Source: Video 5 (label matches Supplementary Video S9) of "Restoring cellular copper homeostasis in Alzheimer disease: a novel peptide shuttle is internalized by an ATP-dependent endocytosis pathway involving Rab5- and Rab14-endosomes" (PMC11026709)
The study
The authors designed a peptide, AKH-αR5W4, which joins a Cu(II)-binding part to a cell-penetrating part, with the aim of correcting copper imbalance in Alzheimer's disease. They study how it gets into cultured cells and which compartments it travels through, using drugs, siRNA and fluorescent Rab proteins.

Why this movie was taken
It extends the Rab marker experiments from HeLa cells to PC12 cells, a sympathetic neuronal cell model. Living PC12 cells transiently expressing Rab4-GFP (green; marks endosomes of the fast recycling route to the cell surface) received 10 µM rhodamine B-labelled peptide (red) for 5 min, which was then washed out. Single merged confocal view. The printed clock gives minutes:seconds after washout, 00:00 to 19:50 over 120 frames, about 10 s apart (the caption says 30 s). No scale bar is visible.

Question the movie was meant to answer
Where is the red peptide over time after washout, and does it overlap with Rab4-positive structures?

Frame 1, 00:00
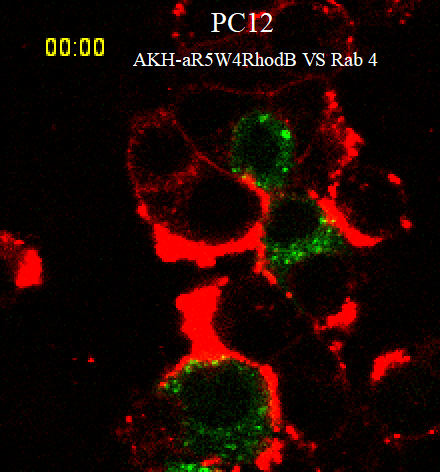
PC12 cells constantly internalise plasma membrane into early endosomes, which sort cargo toward degradation or back to the surface. Rab4, a small GTPase that cycles between cytosol and membrane, marks the fast return route. The peptide's arginine- and tryptophan-rich part should bind anionic surface sugars and lipids, as related cell-penetrating peptides do, and then enter by endocytosis or by crossing the membrane directly. The experiment asks whether peptide taken up after a 5-min pulse passes through Rab4 endosomes.

At washout, most of the peptide is still on the outside of the cells. It outlines cell-cell contacts as thin lines and forms thick deposits on some exposed faces, probably aggregates or peptide held on surface material; their saturated signal prevents comparing amounts. Several cells already contain faint peptide specks in the cytoplasm, so some uptake has probably begun, while their nuclei and most of the cytosol remain dark, which argues against massive direct entry.

Only a few cells express Rab4-GFP, as expected for transient transfection. Their Rab4 lies in cytoplasmic puncta over a diffuse haze, around dark nuclei. Overlap is confined mostly to cell margins, where Rab4 puncta abut the peptide coat; at this resolution that could be simple proximity, so it does not yet show peptide inside Rab4 endosomes.

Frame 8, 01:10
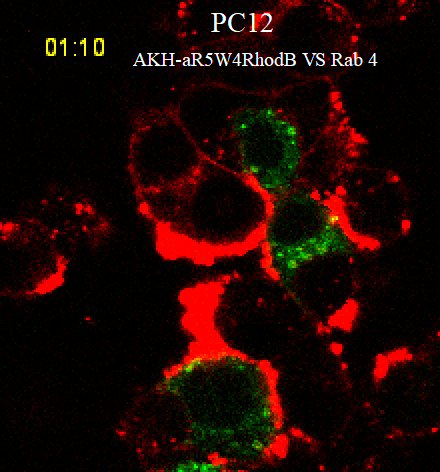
Most of the peptide is still held at the cell surface 70 s into the chase: the cell-contact lines and thick deposits of the main cluster are nearly unchanged, so washout has not stripped this pool and uptake has not visibly drained it. A few more peptide specks are visible in the cytoplasm of the unlabelled cell beside the uppermost Rab4 cell, consistent with continuing endocytosis, though vesicles drifting into the optical section would look the same.

The isolated cell changes abruptly. After 00:50 its deposit becomes a thin crescent and a speckled region appears beside it. Seconds is too fast for bulk uptake; this poorly adherent cell type probably rolled or shifted through the focal plane, exposing specks that could be internal or on its surface.

Rab4 puncta rearrange within cells, as mobile endosomes would. Overlap remains strongest against the peptide coat; a few puncta deeper in the middle cell look faintly mixed, too weakly to establish peptide entry into Rab4 endosomes.

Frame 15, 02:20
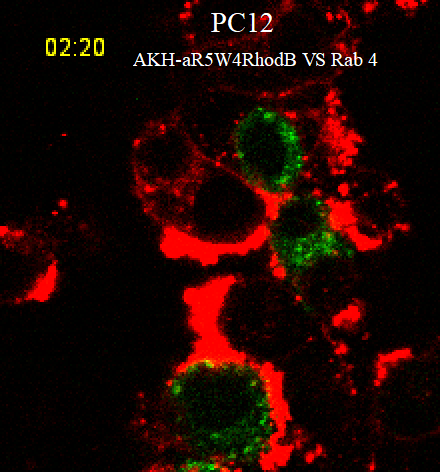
Most of the peptide is still bound outside the cells more than two minutes into the chase. The thick deposits persist on the same faces of the main cluster, so this pool is neither washing off nor being taken up in bulk.

The isolated cell's surface coat changes reversibly: its specks largely vanish within 10 s, the crescent opens into a thick, hollow rim by 01:40, then returns to a crescent by 02:20. That supports the cell rocking or shifting through focus, and argues against the earlier specks being a burst of uptake.

Between 02:10 and 02:20, contact lines across the cluster become fainter and beaded while granular deposits spread on its outer flank. Such a sudden, shared change is probably a focal shift, so the extra specks cannot be counted as new endosomes, although slow endocytosis may continue.

Rab4 puncta still fill the cytoplasm around dark nuclei. Their overlap with peptide stays mainly at coated margins and has not clearly increased, so peptide entry into Rab4 endosomes remains unproven.

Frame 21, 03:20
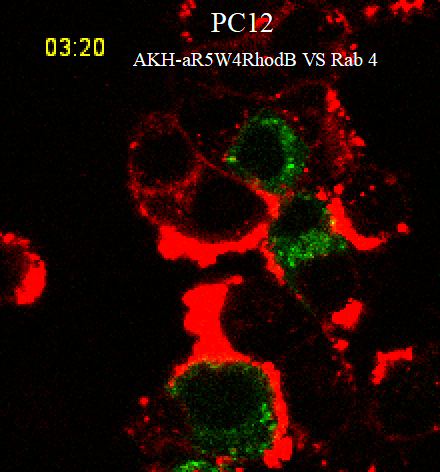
The two unlabelled cells above the large deposit are slowly taking up peptide: the haze and specks around their dark nuclei are by now more than half again as strong as at washout. The signal in their nuclei and in the medium has not risen, and the gain persists as the focus varies, so neither glare nor focus explains it well. Most peptide is still held outside the cells, as thick deposits on the same cluster faces.

Cell-contact lines sharpen again within 10 s of 02:20 while the granular flank deposits thin out, supporting a focal shift as the cause of that sudden change rather than peptide detaching or being internalised.

The isolated cell keeps moving: specks beside it sharpen at 02:50, vanish by 03:00, and its crescent then thickens into a curved cap. Peptide on or in a rocking cell, passing through the optical section, would do this; vesicle traffic would not clear a whole patch together.

The uppermost Rab4 cell becomes more angular, with a bright punctum meeting peptide at its corner. A mixed spot also persists where the middle cell abuts a deposit. Both lie at coated margins, so they could be recycling endosomes near the membrane carrying peptide, or simply lying beside it.

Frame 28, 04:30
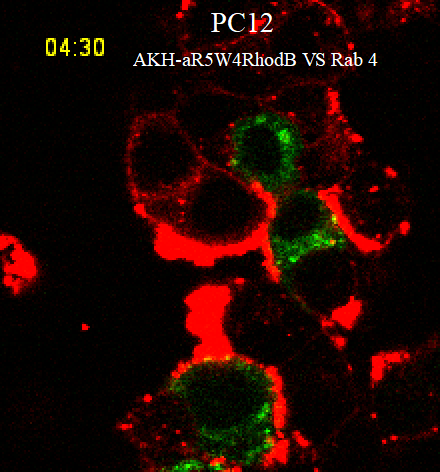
The cells still hold most of the peptide at their surface at 04:30, with the thick deposits on the same cluster faces, but uptake continues: the haze around the nuclei of the two unlabelled cells above the large deposit is now close to double its level at washout, while their nuclei stay dark.

Small bright particles appear in cell-free medium at 03:30, 03:40 and 04:30, each in a different place. These are probably drifting peptide aggregates or coated debris, so some peptide outside the cells is not fixed to a membrane.

The isolated cell keeps its crescent until 04:10, then within 20 s becomes a patchy, nearly filled cap. That fits the optical section grazing its coated surface as it tilts, rather than peptide flooding inward.

The middle Rab4 cell gathers its Rab4 into a brighter band between two dark regions. The mixed spot at its coated corner persists, and by 04:30 another lies just inside the margin. This is slightly better evidence for peptide in a Rab4 endosome, though optical overlap remains possible. The uppermost Rab4 cell becomes rounder and its corner punctum is less prominent.

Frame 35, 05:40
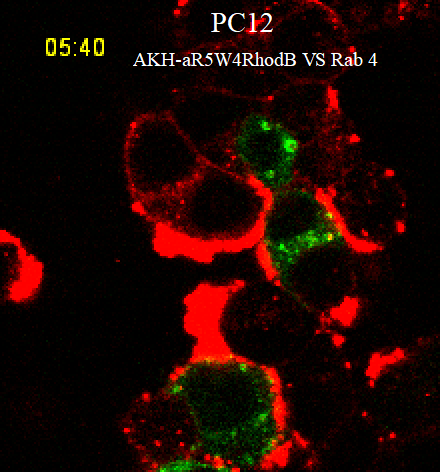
The uppermost Rab4 cell now concentrates Rab4 on a few large endosomes. One next to its right-hand neighbour looks ring-shaped at 04:50 and again from 05:20, as expected if Rab4 coats the membrane of a swollen vesicle. Endosome fusion or clustering could produce this, perhaps helped by Rab4 overexpression, though the cell also narrows and may present a different plane. Inside the ring Rab4 is dimmer and weak peptide signal is present, most clearly at 05:40 and well above the surrounding cytoplasm. That hints at a lightly loaded Rab4 endosome, although the peptide-coated neighbour is close. A mixed spot at the cell's opposite margin is visible from about 04:30 to 05:20, varying in strength, and is gone ten seconds later, so it is more than a one-frame overlap.

The middle cell keeps its mixed spot just inside the coated margin as its Rab4 band narrows, which modestly strengthens the case for a peptide-containing endosome there.

The isolated cell's patchy cap shrinks by 05:00, then reopens as a hollow crescent, again fitting a tilting coated surface. Elsewhere, the thick surface deposits persist, and the haze in the two unlabelled cells above the large deposit is about twice its starting level, now rising more slowly.

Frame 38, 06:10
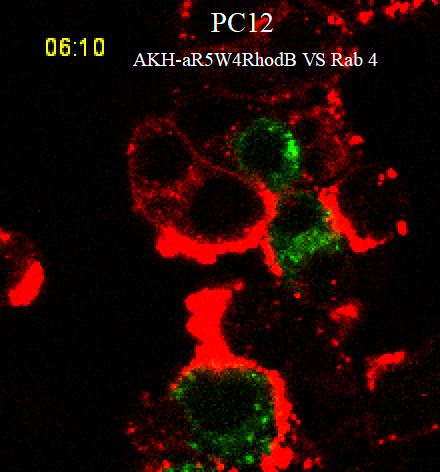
The cluster probably shifted slightly through the focal plane just after 05:40, so most of what is new reflects a different slice of the cells rather than a burst of uptake. Within 10 s, and at once in several cells, much of the thin outline around the dark region below the middle Rab4 cell is lost, the deposit below it starts to shrink, and peptide grains appear on the outer flank. That dark region is probably an unlabelled neighbour pressed against the middle cell, because it has far less Rab4 haze than the nuclei of transfected cells. The isolated cell's hollow crescent becomes a compact cap with a faint haze beside it.

The middle cell's mixed spot inside the coated margin dims at 05:50 and is much weaker by 06:10, while Rab4 there remains. Because this follows the shift, the endosome may simply have left the plane, and its fading says little either way about peptide in a Rab4 compartment. Overlap persists where Rab4 abuts the coat.

The uppermost cell's Rab4 ring becomes a filled, elongated patch by 06:10, as a vesicle cut off-centre, or one that deforms or clusters, would look. Weak peptide signal stays within it through 06:10, consistent with a lightly loaded endosome. The thick surface deposits remain.

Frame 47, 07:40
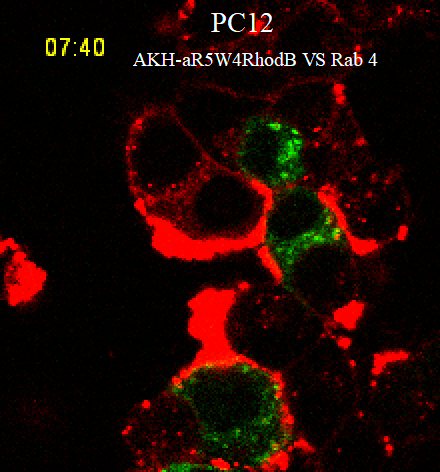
The cluster probably returned to a focal plane close to its pre-05:40 one between 07:20 and 07:40, over two 10-s steps, after more than a minute of little change. The thin outline around the dark neighbour below the middle Rab4 cell returns, the deposit below it enlarges, the bottom Rab4 cell's flank coat thins and beads, and the isolated cell's compact cap becomes patchy.

Mixed spots are again distinct just inside the middle cell's coated margin at 07:40, with Rab4 puncta now partly separated from the coat. Their return with the focal plane is consistent with peptide in Rab4 endosomes there, although optical overlap remains possible.

The unlabelled cell beyond that margin shows more peptide specks, probably endocytic vesicles or surface grains brought into view. The uppermost cell's Rab4 patch loses its weak peptide signal at about 06:20 and breaks into several puncta by 07:00, before the later shift, as clustered endosomes dispersing would, with only brief mixed spots at 07:00 and 07:20. The thick surface deposits persist and nuclei stay dark.

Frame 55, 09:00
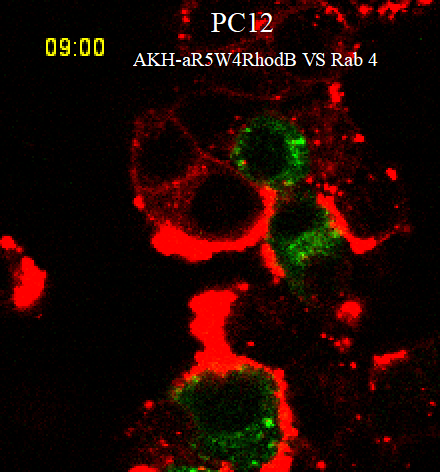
The cells probably moved through the focal plane again between 08:50 and 09:00. Together, the thin outline around the dark neighbour below the middle Rab4 cell is lost, the outer cells' contact lines soften, and the unlabelled cell beyond the middle cell's coated margin loses many specks. This looks like a new slice, not peptide leaving endosomes.

The uppermost Rab4 cell shows a distinct mixed spot within its bright Rab4 cluster from about 08:00 to 08:20, away from the thick deposits and before that shift; it is gone by 08:30. The cell becomes rounder from about 08:50, with Rab4 puncta around its dark nucleus, and by 09:00 it has a small mixed spot on the side facing the unlabelled cells. The middle cell also shows a weak mixed spot within its Rab4 band, away from the coated margin. All three fit peptide in recycling endosomes better than overlap with the thick coat does, but stacked structures could look the same, and they need to persist.

The isolated cell's cap shrinks until 08:30, then refills into a compact crescent, again suggesting tilting. Most peptide remains at the surface, and nuclei stay dark.

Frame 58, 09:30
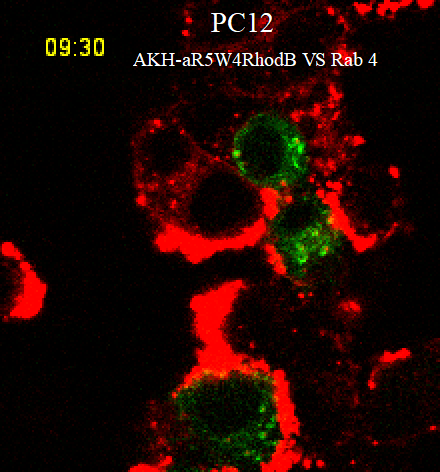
The cluster was cut through a different slice again by 09:30, probably farther from the middle of the nuclei. Most of the change comes after 09:10: the dark nuclear regions of the left unlabelled cell and the middle Rab4 cell shrink, contact lines break into grains, and the unlabelled cell beyond the middle cell's coated margin fills with specks. These are probably vesicles or surface grains near that cell's top or bottom, not a burst of uptake.

The middle cell gives the best support yet for peptide in Rab4 endosomes. The weak mixed spot within its Rab4 band persists through 09:20, and by 09:30 a distinct one lies elsewhere among its Rab4 puncta, away from the thick coat. Near the cell's top or bottom, however, surface peptide could overlie Rab4, and many puncta remain unmixed. The uppermost cell's inward-facing punctum also persists, but looks mainly Rab4 by 09:30.

The isolated cell's cap reopens into a hollow crescent, again fitting tilting. Thick surface deposits still hold most of the peptide.

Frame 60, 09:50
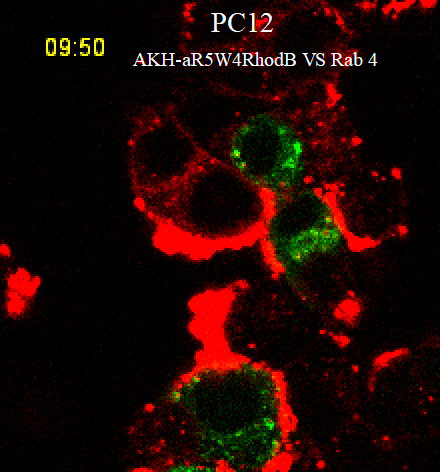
The cells returned to a slice nearer the middle of their nuclei, this time over two 10-s steps. Dark nuclear regions widen in the left unlabelled cell, contact lines become continuous, and specks thin in the cell beyond the middle cell's coated margin, supporting the view that the 09:30 specks lay near its top or bottom.

The uppermost Rab4 cell's inward-facing punctum is mixed again by 09:40, and a smaller mixed spot lies beside it at 09:50. Recurrence over about 50 s, despite changing focus and away from thick deposits, favours peptide in or attached to a Rab4 endosome, though membrane-bound peptide at this cell edge remains possible. The middle cell gathers Rab4 into a band, with a mixed spot at its lower edge, but most puncta stay unmixed. New mixed puncta in the bottom cell abut its coat and are weaker evidence.

The isolated cell's crescent closes, then becomes a lobed clump, probably the section grazing its coated surface. Most peptide remains at the surface.

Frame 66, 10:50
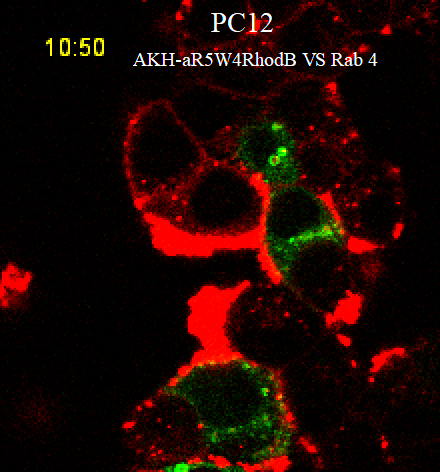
The uppermost Rab4 cell now gives the clearest sign so far of peptide inside a Rab4 compartment. A mixed centre is already visible in its clustered bright endosomes at 10:40, and by 10:50 one of them looks like a small ring with peptide signal at its centre, away from the thick deposits. That is the arrangement expected if Rab4 coats the membrane of a vesicle carrying peptide, and the central peptide is stronger than in the ring around 05:40. The ring shape is distinct in only this frame, so stacked structures remain possible. The cell's inward-facing mixed spot lasts until about 10:30, then fades.

The cluster probably drifted closer to the middle of its nuclei, slowly at first and then more sharply after 10:40. The middle cell's Rab4 band narrows between two widening dark regions, with mixed spots mostly at its coated end, while the left unlabelled cell's nucleus enlarges and its outline becomes continuous. In the unlabelled cell beside the lower thick deposit, specks sharpen next to a dark region, probably its nucleus, consistent with internal vesicles. Most peptide still remains at the surface.

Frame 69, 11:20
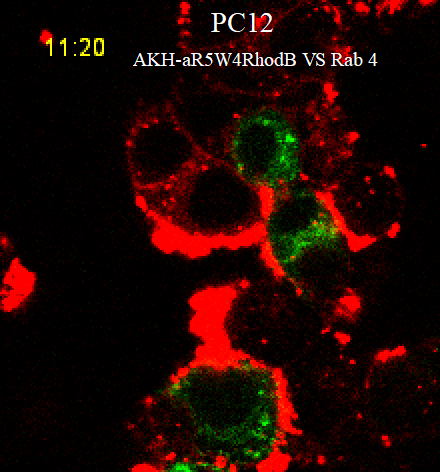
The cells were probably cut through a different slice again, abruptly by 11:00 and then more gradually. The left unlabelled cell's dark nuclear region shrinks and its outline breaks into grains, the bottom Rab4 cell's beaded flank coat becomes thick and continuous, and specks fade in the cell beside the lower deposit. None of this requires new uptake.

The uppermost cell's peptide-centred Rab4 ring is gone by 11:00, leaving mainly Rab4 puncta as the cell rounds up. The endosome may have moved, changed shape or left focus, so that single-frame ring remains suggestive only. The bottom cell shows a Rab4 ring near its flank at 11:00, which fills in by 11:20; no peptide is evident inside, so peptide is not visible in every large Rab4 endosome.

The middle cell's Rab4 band broadens, and mixed spots appear among its puncta by 11:20, mostly toward the coated margin. These fit peptide in some recycling endosomes, but stacked surface peptide remains possible. Thick surface deposits still dominate.

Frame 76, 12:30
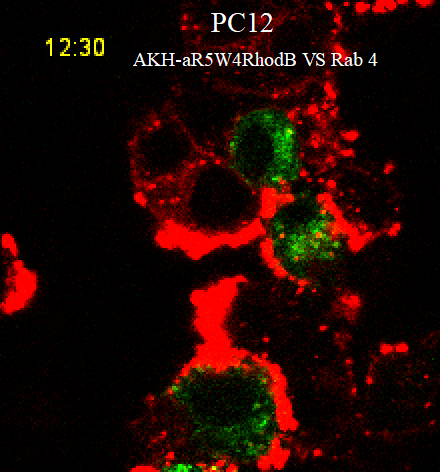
The uppermost Rab4 cell again shows what looks like peptide inside a Rab4 compartment. Its Rab4 gathers on a few large, bright endosomes by 12:00, and at 12:10 one beside the nucleus resembles a ring with peptide signal at its centre. Mixed signal is already faint there at 12:00 and lingers at 12:20, so this case spans about three frames, away from the thick deposits. It strengthens the single-frame ring at 10:50, although I cannot tell whether it is the same endosome.

The cluster was probably cut through a different slice between 12:20 and 12:30: contact lines break into grains, specks fill the uppermost cell's unlabelled neighbour, and the dark neighbour below the middle cell nearly disappears from the slice. The mixed endosome is lost in that step, so its fate is unknown. The middle cell shows several mixed spots among its Rab4 puncta from 12:20, more distinct at 12:30. As at 09:30, these could be loaded endosomes or overlying surface grains. Most peptide remains outside.

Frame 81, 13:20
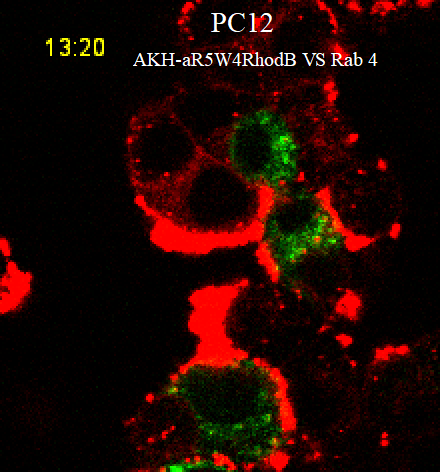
The cells probably returned to a slice nearer the middle of their nuclei, in an uneven way: contact lines smooth out by 12:50, grains and specks partly return at 13:00, and by 13:20 outlines are continuous and the dark neighbour below the middle Rab4 cell has reappeared. The specks in the uppermost cell's unlabelled neighbour thin with this shift, so their loss is not evidence of peptide being recycled out.

The middle cell's mixed spots follow the same pattern, several at 12:30 and again at 13:00, but by 13:20 mainly near its coated margin and at the lower edge of its Rab4 band. This suggests that many of the 12:30 spots lay near the cell's top or bottom, where surface peptide could overlie Rab4; the few that remain are better candidates for loaded endosomes. The uppermost cell's Rab4 clusters disperse into puncta with weak mixed signal returning at 13:00 to 13:10 but no clear peptide-centred ring, so the 12:10 case is not clearly renewed.

The isolated cell's cap becomes perforated from 13:10, again fitting tilting. Surface deposits still hold most peptide, and nuclei stay dark.

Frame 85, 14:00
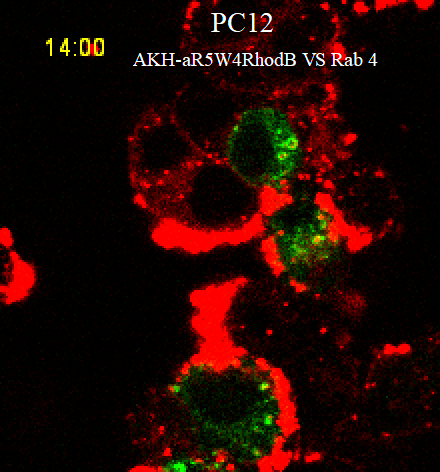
The uppermost Rab4 cell again shows Rab4 on enlarged, ring-like endosomes, this time two side by side beyond its nucleus. They emerge by 13:50 and are sharper at 14:00, when the lower ring has mixed peptide signal at its centre and the upper a weaker trace. This renews the 12:10 case, as peptide enclosed by a Rab4-coated membrane would look, although the rings are only a few pixels wide. The area of mixed signal in this cell about doubles over these 40 s, to its largest so far.

In the middle cell, one mixed spot within its Rab4 band stays in nearly the same place from 13:20 to 14:00, shifting from mainly peptide toward balanced signal by 13:40. A loaded recycling endosome gaining Rab4 would do this, but so would a changing optical overlap, and mixed grains are spreading across this cell as the slice approaches its coated surface.

The slice probably drifts again, mainly after 13:50: contact lines become grainy, the dark neighbour below the middle cell closes, and the deposit beyond it fades. The bottom cell's brighter Rab4 puncta may partly reflect this. Most peptide remains outside, and nuclei stay dark.

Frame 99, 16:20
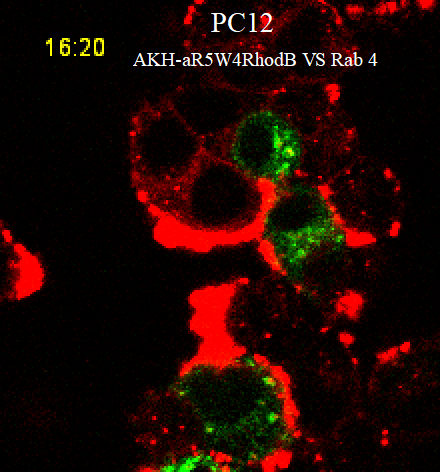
The uppermost Rab4 cell now gives the most sustained evidence so far for peptide inside a Rab4 compartment. Beyond its nucleus, bright Rab4 endosomes carry mixed signal in every frame from 14:00 to 16:20, with peptide-containing centres at 14:20, around 15:10, and at 16:00 and 16:20. I cannot be sure it is one endosome throughout, but more than two minutes of unbroken overlap in the same region, across a focal change, makes chance overlap with surface grains unlikely. Equally bright Rab4 endosomes early in the movie carried almost no peptide signal, so Rab4-GFP light leaking into the peptide image does not explain it.

The cluster probably moved farther from the middle of its nuclei around 14:20, then back, mainly after 15:10. Dense specks in the unlabelled neighbour thin, contact lines smooth, and the middle cell's dark nuclear region reopens. That cell's mixed spots fade together, by about half, as surface grains leaving the slice would; the loss does not demonstrate recycling, and more mixed signal remains than at the start. Most peptide remains at the surface, and nuclei stay dark.

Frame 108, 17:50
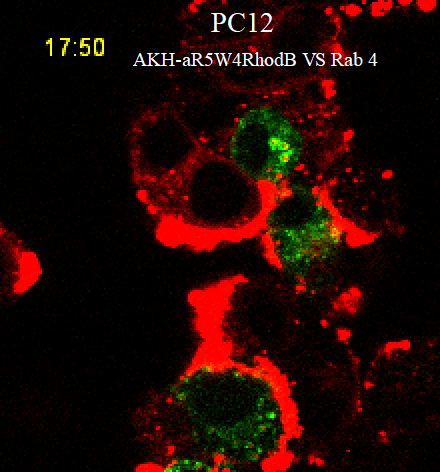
The uppermost Rab4 cell continues to hold peptide inside Rab4 endosomes. Its Rab4 stays concentrated on a few large, clustered endosomes beside the nucleus, with mixed signal there throughout this interval, clear at 17:20, and by 17:50 at least two have peptide centres with Rab4 around them. Persistence of this arrangement in the same region, away from the thick deposits, supports peptide reaching part of the fast recycling route, though it does not show that peptide is being returned to the surface.

The middle cell gains a strong mixed spot at its coated margin by 17:20, which is broader by 17:50. Peptide-loaded endosomes could gather there, but the adjoining coat also spreads inward as the slice changes, so this is weaker evidence. The cluster probably shifted focus around 17:20 and more sharply after 17:40: the dark neighbour below the middle cell fills with faint signal, the outer deposit turns grainy and the bottom cell's flank coat thickens. Most peptide remains at the surface, and nuclei stay dark.

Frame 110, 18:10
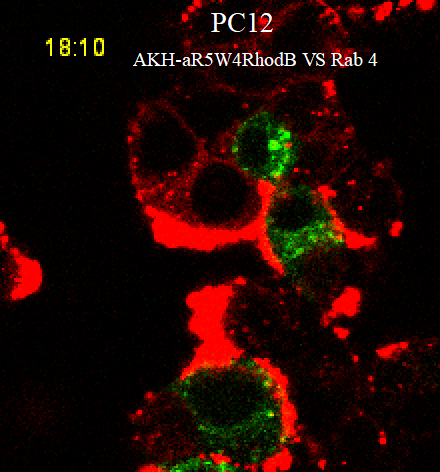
The cells probably returned to a slice nearer the middle of their nuclei in a single step after 18:00; little changed in the 10 s before. Together, the left unlabelled cell's nuclear region enlarges, the middle Rab4 cell's Rab4 narrows to a band above its reopened dark neighbour, the outer deposit turns from grainy to solid, and the bottom cell's flank coat thins.

The uppermost Rab4 cell keeps its peptide-centred endosomes through 18:00. By 18:10 its Rab4 clusters are still bright, but the share of bright Rab4 carrying peptide has fallen by nearly half, with one small peptide-rich spot beside them and weaker mixed signal elsewhere. Some loaded endosomes probably left the plane, so this is not evidence that they released peptide.

The middle cell's broad mixed patch shrinks to a small spot at the coated margin as the coat there thins, suggesting that much of the patch was overlap with surface peptide. The bottom cell's new mixed puncta lie against its coat and are equally ambiguous. Most peptide remains outside, and nuclei stay dark.

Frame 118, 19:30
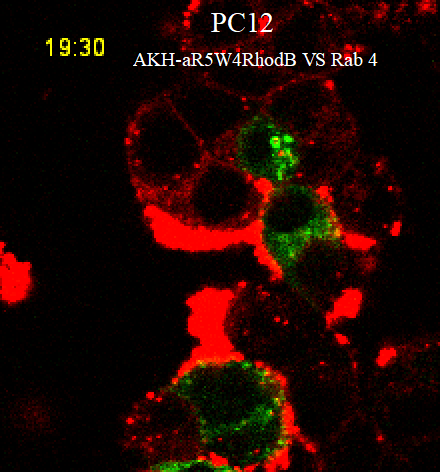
The uppermost Rab4 cell again carries more peptide inside enlarged Rab4 endosomes, in several at once. Mixed signal in its Rab4 cluster recovers by 18:20 to 18:30. At 19:00 several endosomes have peptide-containing centres, and at 19:30 at least two still do, one with a clear Rab4 rim. This supports the view that the dip at 18:10 was loaded endosomes leaving the plane, not releasing peptide. The arrangement also survives a probable focal shift between 19:00 and 19:20, making chance overlap with surface grains less likely. Peptide thus probably reaches some Rab4 compartments, but its return to the surface is not shown.

With that shift, the dark neighbour below the middle cell reopens, the middle cell's coated margin breaks into grains and the bottom cell's flank coat thins and beads. Mixed spots at those margins therefore remain ambiguous. The isolated cell's crescent becomes a nearly filled mass by 19:20, again fitting tilting. Most peptide remains at the surface, and nuclei stay dark.

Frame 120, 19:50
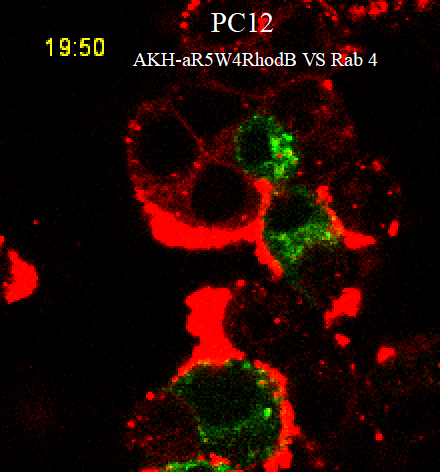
The uppermost Rab4 cell ends the movie with peptide still associated with some Rab4 endosomes. Peptide-containing centres persist at 19:40, then by 19:50 its Rab4 spreads into a more connected cluster, with a peptide-rich spot and weaker mixed signal among it. Endosomes may have moved or tubulated, but a probable focal shift in the same step reshapes the middle cell's upper dark nuclear region and thickens its coated margin, so the weaker overlap does not show peptide release.

The bottom cell's Rab4 punctum near its flank brightens and is mostly unmixed by 19:50. The isolated cell's mass becomes perforated, then a hollow crescent, again fitting tilting, and a particle appears in the medium nearby, probably a drifting aggregate.

After nearly 20 min, most peptide remains at the surface and nuclei stay dark. The cells have nevertheless taken some up: haze around the nuclei of the two unlabelled cells above the large deposit is now 2.5 to 3 times its level at washout, and peptide covers more of the Rab4 signal in all three Rab4 cells than it did then. Peptide probably reaches some Rab4 compartments, best supported in the uppermost cell; return to the surface is not shown.

